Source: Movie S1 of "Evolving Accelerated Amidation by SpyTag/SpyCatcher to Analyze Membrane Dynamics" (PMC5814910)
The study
The authors use phage display to develop a peptide tag (SpyTag002) and protein partner (SpyCatcher002) that form a spontaneous covalent amide bond, and use the pair to label an outer-membrane protein on living bacteria.

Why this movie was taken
It follows a pulse-labelled surface protein on live E. coli without drug treatment; a companion movie shows bright field, and another pair shows cells treated with the division inhibitor cephalexin. The bacteria express intimin (an outer-membrane protein with a peptidoglycan-binding periplasmic domain) fused to SpyCatcher002. Before filming they were labelled with SpyTag002 fused to the green fluorescent protein mClover, so the signal reports intimin molecules labelled at the start. Single panel, green fluorescence channel shown in grayscale. The printed clock runs from 00:00 to 00:45 (45 min in total, at 37 °C); 10 frames, so about 5 min apart if evenly spaced. Scale bar 2 µm.

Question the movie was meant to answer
Where on the cells is the labelled intimin, and does its distribution change over 45 min as the bacteria grow and divide?

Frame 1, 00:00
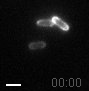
These *E. coli* carry intimin on their outer membrane, with its β-barrel in that membrane, a periplasmic domain that binds peptidoglycan, and the fused SpyCatcher002 exposed to the medium. SpyTag002-mClover bonds covalently to SpyCatcher002 and, as a folded protein, should not cross the outer membrane, so the signal marks only intimin that was already on the surface during the pulse. Intimin exported later stays dark. In *E. coli*, other outer-membrane proteins are inserted along the sides and above all at division sites, with little or none at old poles (PMC9242858). They diffuse little, so old molecules should stay at the old poles while new surface dilutes the label elsewhere. The movie tests whether intimin behaves this way.

At the start, three short rods, each about 2–3 µm long, carry label around their outlines with dimmer interiors, as expected for a surface protein. The label reaches both side walls and poles, but unevenly: the brightest cell is richest at the pole touching its neighbour and already dimmer near mid-cell, and that neighbour has a brighter spot at its free pole. The separate third cell is much fainter, probably because cells differ in intimin-SpyCatcher002 expression or display. The brightest cell may already be starting to constrict: in the matched bright-field movie its middle is about 0.73 µm wide against 0.8 µm or more on either side. The other two rods show no clear waist.

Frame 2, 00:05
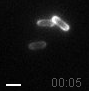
The labelled intimin has kept its arrangement over these five minutes, which fits outer-membrane proteins that hardly move. In the brightest cell the pole touching its neighbour is still the richest, both side walls still carry label, and mid-cell is still dimmer. A freely diffusing membrane protein would cross a 3 µm cell in seconds to a few minutes and should have evened out this difference. Confinement within the crowded outer membrane would hold it in place. Intimin's grip on peptidoglycan may add to this, but it need not be the cause: OmpA lacks long-range diffusion even after its peptidoglycan-binding domain is removed (PMC3637615).

Growth is barely detectable: the brightest and the faint separate cell look longer by about 0.1 µm at most, near the resolution limit. *E. coli* growing fast at 37 °C would add over 10% in this time, so these cells are growing slowly and may still be recovering from labelling and mounting. With so little new surface, little further dilution is expected yet, and none is clear. The finer mottling in the neighbour and the softened spot at its free pole could come from a slight focus change rather than from intimin moving.

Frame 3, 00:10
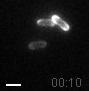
The brightest cell keeps its labelled intimin richest at its two poles and poorer between them, with no clear further loss from mid-cell in this interval. The cap at the pole touching its neighbour looks larger and more solid than at 00:05, but all three cells look brighter, the faint one by about 10%, and the mid-cell signal has risen along with the poles. No new label is available, so illumination, focus or display explains the stronger contrast better than intimin moving toward the poles. The cell has lengthened by roughly 0.1 µm, so growth is slow but continuing, and any unlabelled envelope added so far is too little to show as a new dark zone.

The cell looks slightly narrower beside the cap. Glare from the cap could do this, but the matched bright-field movie shows a shallow waist there too, about 0.67 µm wide, so an early septum is probably forming. The neighbour's free-pole spot is sharp again, supporting focus rather than intimin movement as the reason it softened earlier. The faint cell keeps its arrangement.

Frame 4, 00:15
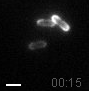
The brightest cell is now constricting. It carries its labelled intimin as two pole-centred shells, with a dimmer belt near mid-cell where both side walls lose signal. Weak label alone can make a flank look pinched, and in fluorescence only one side shows an indentation, but in the matched bright-field movie the cell body itself narrows at this belt to about 0.6 µm. FtsZ-guided synthesis would concentrate new wall there, and unlabelled outer membrane inserted with it would dilute the old intimin. The cell has lengthened by only about 0.1 µm, so this is slow growth with division already under way.

The cap that looked filled at 00:10 is now a bright outline around a dimmer interior, and its flank label fades gradually, so glare or focus probably exaggerated its solidity and abrupt edge.

In the neighbour, label on one side wall now weakens beyond the free pole, and the faint cell's ends stand out slightly more. Both hint at the same polar pattern, but focus could contribute.

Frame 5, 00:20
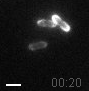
The brightest cell is dividing, and its two halves begin to turn against each other. Its label-poor belt has become a gap on one flank, with a shallow notch roughly opposite on the other. In the matched bright-field movie the body narrows there to about 0.5 µm, so the waist is real and not just missing label. The half touching the neighbour has rotated by roughly 10° since 00:15, away from the other half's axis, as expected once a thinning septum gives way at mid-cell. The cell has lengthened by only about 0.1 µm, so new envelope is probably concentrated in a narrow zone. Labelled intimin remains in both polar shells and has not visibly spread into the gap, which supports its confinement.

The shells look brighter, but the background and the other cells rose too, so this is not new labelling. In the neighbour, intimin stands out at both ends with a patchy middle; its bright-field outline is only slightly narrowed. The faint cell has no clear belt. Bleaching should dim a whole cell and would not explain a mid-cell gap.

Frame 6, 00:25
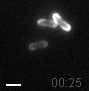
The brightest cell's division site now acts as a hinge. Both flanks pinch in at the label-poor belt and the halves bend there, to more than 20°, with the half touching the neighbour swinging away from the other's axis. A rod held by one continuous, stiff wall would not normally kink like this, so the septum is probably well advanced. The matched bright-field movie shows the same deep constriction. Uneven septal splitting, or pressure from the adjoining cell, could drive the bend. The halves still touch, and neither label nor bright field can show whether their cytoplasms have separated.

Lengthening continues at roughly 0.1 µm per interval, so the swing is a change of angle rather than a growth spurt. The future new poles remain poorer in labelled intimin, as expected if septal synthesis builds them from unlabelled envelope. Older molecules stay on the old poles and adjoining sides, without visibly refilling the junction.

The neighbour keeps its rich free pole, while signal near its middle has fallen to about two-thirds of that pole. Its bright-field outline narrows there too, to about 0.7 µm, so it has probably begun an early constriction. The faint cell shows a slightly weaker middle and no waist.

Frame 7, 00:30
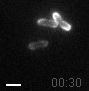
The brightest cell keeps remodelling its division site, and its halves now look like two daughters meeting at a label-poor junction. Each daughter holds labelled intimin as a shell around its old pole that fades toward the septum, so the new poles probably contain much unlabelled envelope. The bend persists at about 25°. The matched bright-field movie shows the junction still thinning, but whether the daughters have fully separated is below its resolution.

The neighbour's near end has advanced slightly and now lies against the junction. Its growth could be pushing on the hinge, though the earlier swing of the halves could also have exposed more of that end. The bright flank I assigned to the dividing cell at 00:25 may partly combine both cells' touching envelopes. The neighbour's own middle stays poorer in label and slightly waisted, at about 0.65 µm in bright field, so its early constriction is continuing.

The faint cell has lengthened slightly, without a clear constriction. All cells look dimmer, probably from bleaching, focus or illumination; intimin loss is not needed to explain it, and the polar pattern survives.

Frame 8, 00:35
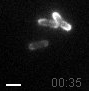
The neighbour is following the dividing cell. Its labelled intimin forms an arc around the free pole that stops near mid-cell, and the opposite flank also weakens there, leaving a label-poor belt between two labelled halves. The belt coincides with a waist of about 0.6 µm in the matched bright-field movie, where both flanks narrow, so it marks a division site and not only a patch of missing label. New, unlabelled envelope is probably being concentrated there. The dip had been building since about 00:25, and a focus change makes it easier to see now. This cell is still lengthening slowly, by 0.1 µm or less in this interval.

In the two daughters, intimin remains strongest around the old poles and fades toward the new ones, so even late in division old molecules have not evened out across the septal surface. They stay bent and close together, and full separation is still unresolved.

The daughters look bright again. Bleaching would not reverse, so focus or illumination better explains the dimming at 00:30. The faint cell shows a clearer outline but no obvious division site.

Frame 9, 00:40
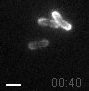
The neighbour's division site is deepening. Both flanks now lose more labelled intimin between the two labelled halves, with mid-cell down to a little over half the free-pole signal. The matched bright-field movie shows paired constriction at the same place, to about 0.55 µm, so new, unlabelled envelope is probably being concentrated at a real septum. The free pole remains richest.

The faint cell shows a dimmer middle between two labelled ends and has lengthened by 0.1 µm or less. Its bright-field outline has no clear waist, so ordinary dilution along its sides is enough to explain this, and the signal is close to the noise.

The two daughters keep their bend, at a little over 20°, and continue to lengthen slowly. Their junction looks more continuous in fluorescence, but only on the side against the neighbour, whose labelled near end lies there; the free flank stays as poor as before. In bright field the junction keeps thinning. The added signal is therefore probably the neighbour's envelope overlapping the junction, not old intimin creeping in or the halves rejoining. The old poles remain clearly richest.

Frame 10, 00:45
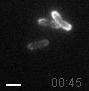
The neighbour is close to dividing. Its label-poor belt has deepened until the two labelled halves look almost disconnected, with about half the free-pole signal at mid-cell, while intimin stays in an arc around the free pole. The matched bright-field movie shows its body pinched to less than 0.5 µm there. Completed division cannot be claimed at this resolution.

The bent pair has lengthened by roughly 0.1 µm in total, and its old poles remain richest in intimin. One flank runs almost unbroken past the junction, but that is where the neighbour's near end touches it, while the other stays notched and weak. In bright field the two halves are more clearly apart than at any earlier time and still bent by a little over 20°, so they are best read as daughters at or near separation, although a thin bridge could escape detection.

The faint cell has lengthened by about 0.1 µm, and its side walls look more continuous, weakening the hint of a mid-cell division site at 00:40. The dimming since 00:40 is probably focus or illumination, since signal also rose and fell in earlier frames.

Over 45 minutes, then, labelled intimin has stayed with old surface, especially the old poles, while growth and division probably diluted it near mid-cell.

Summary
These *E. coli* carry SpyTag002-mClover bonded covalently to surface intimin-SpyCatcher002, so the signal follows molecules displayed during the pulse, and later intimin stays dark. At 00:00 three rods had labelled intimin around side walls and poles, unevenly; the brightest cell was already dimmer and, in the matched bright-field movie, slightly narrower near mid-cell. That cell constricted through 00:20, and its halves swung apart to a bend of over 20° by 00:25 and stayed bent. By 00:45 they were daughters at or near separation. The neighbour followed, with a label-poor waist visible from about 00:25 and deep by 00:45. The faint cell only lengthened. Each rod grew by roughly 30–35%, slow for 37 °C, so two divisions were seen in progress but no full cycle. Confinement in the crowded outer membrane, known from other proteins, would keep old intimin in place; peptidoglycan binding may help but is not needed to immobilise OmpA (PMC3637615).

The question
Labelled intimin lies around the cell outline, on side walls and poles, and stays richest at old ends while division sites are poorer. In the neighbour the change over time is clear: mid-cell signal falls from about four-fifths to half of the free-pole signal as the waist deepens. In the brightest cell the polar pattern was largely present at 00:00 and mainly sharpened around the constriction; its poles are too bright on the display to measure the loss well. The faint cell shows no convincing change. Retention of old molecules with dilution by unlabelled envelope fits best, and matches other outer-membrane proteins, inserted mostly at division sites and little at old poles (PMC9242858). Fluorescence alone cannot show new envelope or prove immobility. Bright field confirms both constrictions but cannot show final separation. Three cells are few.

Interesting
First, the neighbour's free pole is richer in intimin than its other end seems to be, from the first frame on. It may be the older pole, with more accumulated intimin, but overlap with the bright cell hides the other end, so this is a guess. Tracking pole age over several generations before labelling would test it.

Second, the dividing cell bends abruptly, from under 10° at 00:20 to over 20° at 00:25, then holds that angle while the neighbour's growing end lies against the hinge. Uneven septal splitting or a push from the neighbour could cause it. The late signal at this junction is probably the neighbour's envelope, because only the touching side fills in. Comparing isolated and touching dividing cells would separate these causes.

Third, the cells differ severalfold in label, yet all three lengthen by similar fractions. Intimin load may not set growth rate here, and mounting or light stress may slow them all. Three cells make this weak. Measuring growth against label in many cells, with unlabelled and low-light controls, would test it.

